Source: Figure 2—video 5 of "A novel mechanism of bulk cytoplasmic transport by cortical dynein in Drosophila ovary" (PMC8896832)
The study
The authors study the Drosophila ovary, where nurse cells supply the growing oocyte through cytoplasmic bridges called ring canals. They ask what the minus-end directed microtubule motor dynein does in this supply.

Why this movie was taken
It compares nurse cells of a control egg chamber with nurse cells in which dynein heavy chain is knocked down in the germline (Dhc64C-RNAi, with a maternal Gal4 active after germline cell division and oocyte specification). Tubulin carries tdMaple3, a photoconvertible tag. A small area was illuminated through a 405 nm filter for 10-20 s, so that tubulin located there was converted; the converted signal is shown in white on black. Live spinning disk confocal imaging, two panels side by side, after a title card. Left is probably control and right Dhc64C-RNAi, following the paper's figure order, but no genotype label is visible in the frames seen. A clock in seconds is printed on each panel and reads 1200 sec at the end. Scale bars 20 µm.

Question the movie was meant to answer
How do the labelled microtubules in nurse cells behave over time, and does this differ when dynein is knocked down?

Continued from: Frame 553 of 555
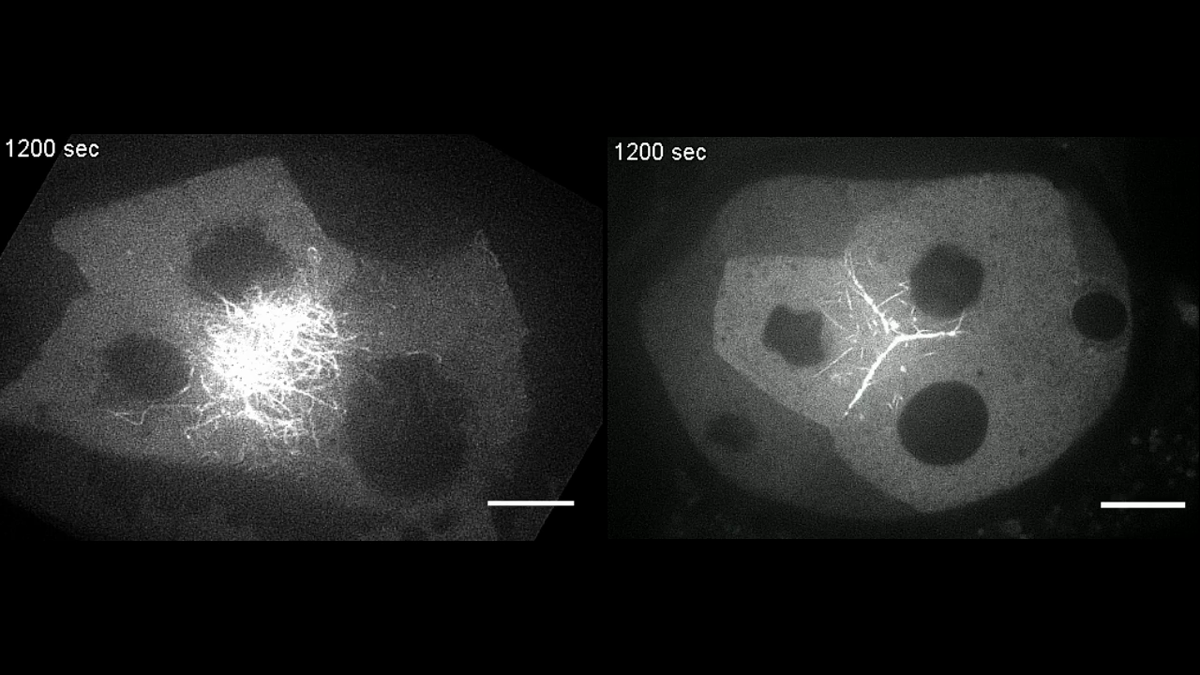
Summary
Nurse cells hold tubulin as mobile dimers and as microtubules, and the two behave differently here. In the Dhc64C-RNAi chamber, converted dimers filled the left-hand marked cell within about 2 min and the larger right-hand cytoplasm by about 6 min, held back by membranes and excluded from nuclei. They then seeped into neighbouring cells, including the presumed oocyte, over the whole 20 min. As this haze thinned, it exposed polymer marked at the start: three bundles along nurse cell borders and scattered cytoplasmic filaments. These kept their places to well within a micrometre until 1200 sec.

In the control, dimers also dispersed, but the polymer was a dense tangle of curved filaments whose pattern was largely replaced within 5 min. A hooked filament lay about 10 µm beyond the patch by 60 sec and had gone by 120 sec. From 960 sec one filament beneath the left nucleus advanced about 8 µm in 4 min along a curved track. Separate filaments lay up to about 20 µm beyond the original patch by 1200 sec, while nuclei roughly kept their places. Most polymer stayed near the patch, so the movement was probably intermittent and variously directed. Dynein probably supplies this force by pushing microtubules from anchored sites.

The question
Control microtubules rearrange, and some distinct filaments appear outside the marked area; in dynein-depleted nurse cells they stay fixed while dimers still spread. The movie answers this clearly for the knockdown (frames 213-335) and supports the difference in the side-by-side sequence (frames 411-553). It answers only partly how control filaments move: one was followed for part of its way, but frames 60 s apart are too coarse for the rest, so entry from another focal plane or assembly from marked dimers is not excluded. One chamber per genotype is shown. The knockdown patch is centred on a junction of cell borders, but the control patch also reaches a membrane, so location alone is unlikely to explain the difference. Dynein's anchoring site and any effect on oocyte supply are not tested.

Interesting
1. Free tubulin reaches the presumed oocyte no faster than the lower-left nurse cell: both have made about half of their 20-minute rise by 360 sec, the upper-left cell about three quarters, and membrane steps last throughout. Without strong dynein activity the oocyte may get no preference over its sisters, and ring canal routes or widths may set passive exchange. The slow, uneven filling is clear, the cause a guess, and background haze limits the numbers. Test: mark ring canals, convert one cell at a time and compare an inert fluorescent protein, in control and knockdown.

2. Converted polymer persists for 20 minutes in both genotypes, suggesting unusually stable microtubules. Persistence is clear in the knockdown; in the moving control, most individual filaments cannot be tracked. Test: measure decay of converted polymer, stain for acetylated tubulin and add colcemid.

3. Knockdown polymer includes straight border bundles, whereas control polymer is a curved tangle, although its patch also reaches a membrane. Dynein may bend microtubules or pull them off the cortex. Against a simple loss from the cortex, another control chamber of the same study shows converted filaments lining cell borders at late times, so I am unsure. Test: convert matched border and central regions in stage-matched chambers, and image all microtubules before and after acute dynein inhibition.

